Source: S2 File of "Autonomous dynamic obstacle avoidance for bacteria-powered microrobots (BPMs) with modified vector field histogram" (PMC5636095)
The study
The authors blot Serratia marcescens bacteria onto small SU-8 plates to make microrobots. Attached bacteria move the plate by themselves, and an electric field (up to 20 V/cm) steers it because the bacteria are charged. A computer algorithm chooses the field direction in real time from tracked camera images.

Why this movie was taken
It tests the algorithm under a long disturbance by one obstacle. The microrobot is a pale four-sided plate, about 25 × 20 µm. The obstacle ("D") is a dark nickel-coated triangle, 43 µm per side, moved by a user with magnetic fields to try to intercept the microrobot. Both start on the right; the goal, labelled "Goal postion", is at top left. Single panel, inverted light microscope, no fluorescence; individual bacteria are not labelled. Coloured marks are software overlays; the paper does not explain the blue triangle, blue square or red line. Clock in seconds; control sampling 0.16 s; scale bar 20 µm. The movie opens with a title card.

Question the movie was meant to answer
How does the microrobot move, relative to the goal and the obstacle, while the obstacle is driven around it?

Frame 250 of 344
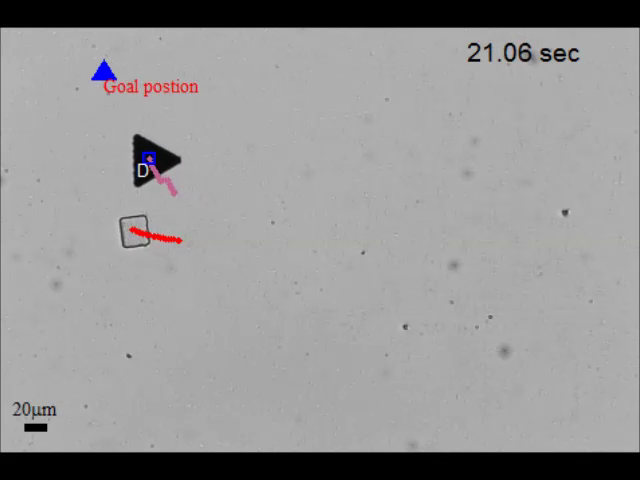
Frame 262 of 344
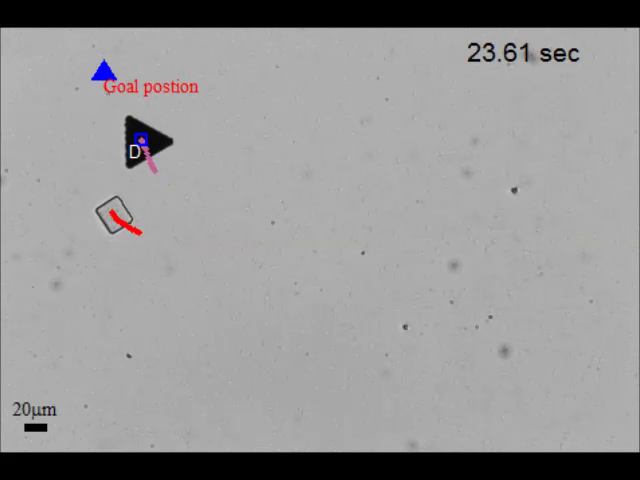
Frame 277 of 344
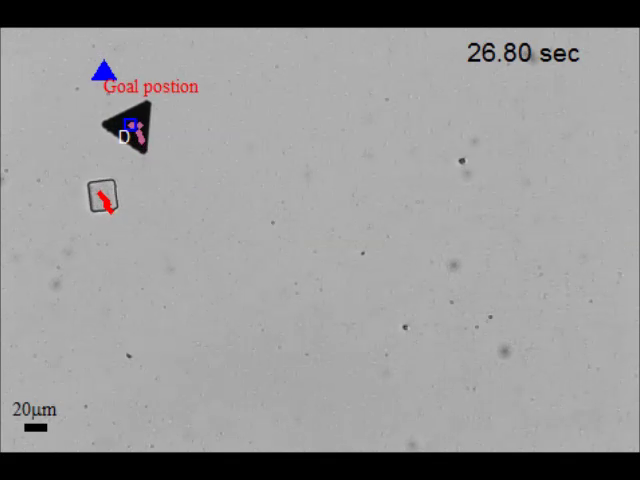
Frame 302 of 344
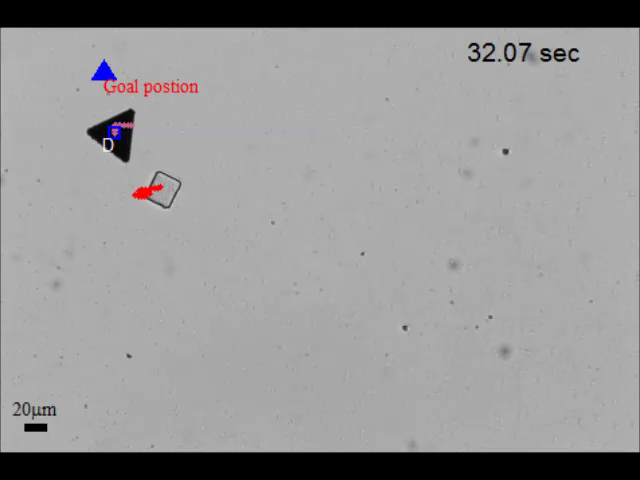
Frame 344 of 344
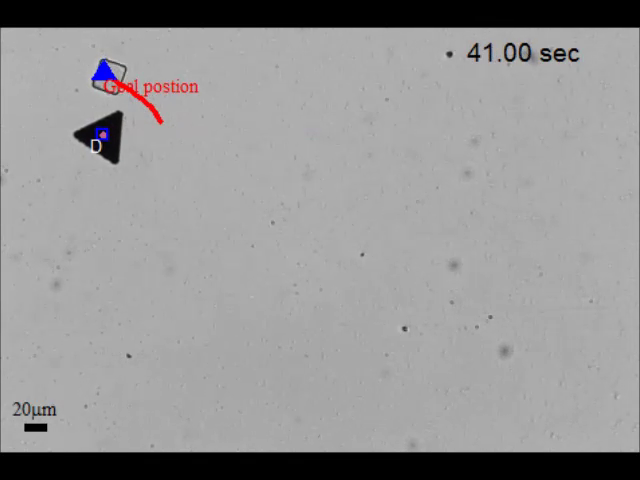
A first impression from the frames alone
After removing motion shared with the speck, a small push remains whose direction turns clockwise with the spinning plate. Seen: the plate and the distant speck make the same large turns, but their displacements are not parallel. From contact-sheet positions, plate minus speck velocity points back along the retreat direction near 30–32 s. It then swings through away-from-goal (about 33–34 s), is near zero (about 35–36 s), and points goalward by 37–41 s, at roughly 1–5 µm/s. That swing is clockwise, the same sense as the plate's roughly 170° spin, while the shared path bends counterclockwise. If a constant offset is allowed, the remainder keeps a fairly even size and turns by about as much as the plate. Known: a uniform field acting on two isotropic charged bodies gives parallel velocities, differing only by a scale factor. Inference: the rotating remainder could be flagellar thrust fixed to the carpet, which would separate the living motor from the electric pull within one run without a field-off control. It is fragile: the offset is a fitted choice, position error is about 1 µm, and the plate passes the triangle at 5–6 µm in the last part.

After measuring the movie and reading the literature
Microrobot's leftover push may turn with its body
In one bacteria-coated plate in one movie, the velocity left after subtracting a drifting speck's turns clockwise in two separate stretches while the plate spins clockwise, but a control on the lifeless speck partly fails, so a push from the bacteria is not established; the idea itself is already the paper's own equation.

The question is whether the bacteria's own push can be seen beneath the electric pull within one run. The evidence is one plate, one speck and one spin, tracked to about 0.2 µm and 0.65°.

Two things must come first. The decisive controls (killed cells, field off, many tracers) are not in these files. And a placebo partly failed: in the claimed late window, adding a vector fixed to the plate improves the fit of the lifeless speck almost as much as that of the plate (speck 3.97 to 2.25, plate 4.59 to 2.37 µm/s).

The observation holds in part. Plate minus speck velocity swings clockwise at about 31–36 s and again at 38–41 s, while the plate spins 188° clockwise. Between these it nearly vanishes and steps counterclockwise. Without a fitted offset, true spin beats reversed spin in only 2 of 4 windows; with the offset, in 4 of 4. The first reader's warning was right.

Evidence for a body-fixed push comes from the longer window. Fig 10b plots this run's voltages. Digitised by eye, they leave a plate error of 4.04 µm/s over 18.5–41 s; a body-fixed vector lowers it to 2.35 without an offset. True spin is the best of nine scales, random angles match it rarely (0.008), and the speck gains little there (4.32 to 4.17), although it gains more at wrong spin scales.

A constant push is contradicted. Over the whole run the gain is only 3.55 to 3.35. The body-frame remainder roughly reverses between 0–18 and 18–41 s, and held-out prediction worsens in 3 of 5 epochs with one mobility and 2 of 5 with two. Its size is about five times that implied by S1 Table. The triangle comes within 12 and 5 µm in two of the three later epochs, and the plate falls far behind the speck near 23–26 s, so field distortion or drag may contribute. The speck also answers x and y drive unequally.

Other movies do not settle it. In S1, two plates in one field agree within about 2.3 µm/s at 6 of 6 sampled times. In S3, a fast-spinning plate fits best at half its spin, not the true spin. None of three opened movies gives a clean repeat.

The idea is already in the paper: Eq. 2 states this decomposition. What is seen is a remainder that turns clockwise in two stretches. That flagella cause it is inference, and these data cannot tell.

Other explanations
1. Field distortion or drag near the triangle (about 0.3 as main cause). For: minimum plate-triangle gap 12 µm (18–26 s), 24 µm (31–36 s), 5 µm (36–41 s); plate slows to 4–8 µm/s while the far speck runs mostly at 13–19 at 22.8–26 s; the paper simulates such distortion. Against: gap reaches 6 µm at 9–18 s with mean speed still 17.4 µm/s.
2. Speck or nominal voltage is a poor field reference (about 0.35 as contributor). For: speck response 1.10 µm/s per V/cm in x, 0.52 in y at constant |U|; its own late fit gains from a plate-angle term it cannot have. Against: in S1, two plates in one field agree to within about 2.3 µm/s at 6 of 6 sampled times.
3. Fit flexibility with slow, autocorrelated signals (about 0.3). For: placebo failure above; random-angle null 0.07 with two mobilities and offset. Against: 0.008 and 0.018 without offset.
4. Different x and y mobility of the plate alone (about 0.1): rms only 4.04 to 3.85.
5. Tracking error: excluded as main cause (0.2 µm jitter).
Rivals overlap, so values do not sum to 1.

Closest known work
Nearest opened: PMC5636095 (the source). Same: Eq. 2 adds a body-fixed bacterial velocity to field drive, fitted from field-off and field-on movies (Fig 2 text). Left as new: only the attempt to extract it within one run with a tracer, and the hint that parameters drift; neither is established here. PMC13086583 (opened, passages only): swimming E. coli turn free symmetric discs clockwise near glass; same persistent turning, but bacteria are in a bath, no electric field, no thrust separation. PMC5604384 (not opened; abstract opening seen): model of beads driven by several attached bacteria. Searches 30, 31, 32, 36, 39 showed no open paper using an inert tracer this way. The source's refs 14, 22, 23 were not reached.

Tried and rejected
Faint background tracers as a local field map: ensemble correlation and shift-and-add gave no trustworthy peak, and never recovered a known motion, so this is not a null result. Early-only fit 18.5–26 s: angle spans 29°, rolled nulls 0.5–1.0, cannot identify a body vector. Transfer between early and late windows: errors 5–9 µm/s, except 2.8 for late-to-early with two mobilities, whose reverse transfer gives 8.6. Body residual by epoch, mobility 0.72: (-2.1, 0.1), (-2.7, 2.6), (1.5, -4.2), (4.5, -6.0), (2.3, -3.3). S3 as positive control, nearly constant voltage 0–9.5 s: 6.61 to 5.61 at true spin (reversed 6.59, rolled null 0.00) but 3.93 at scale 0.5, so it does not cleanly pass. S1 and S3 speeds assume the main movie's pixel scale, and the S1 times may be off by one frame.

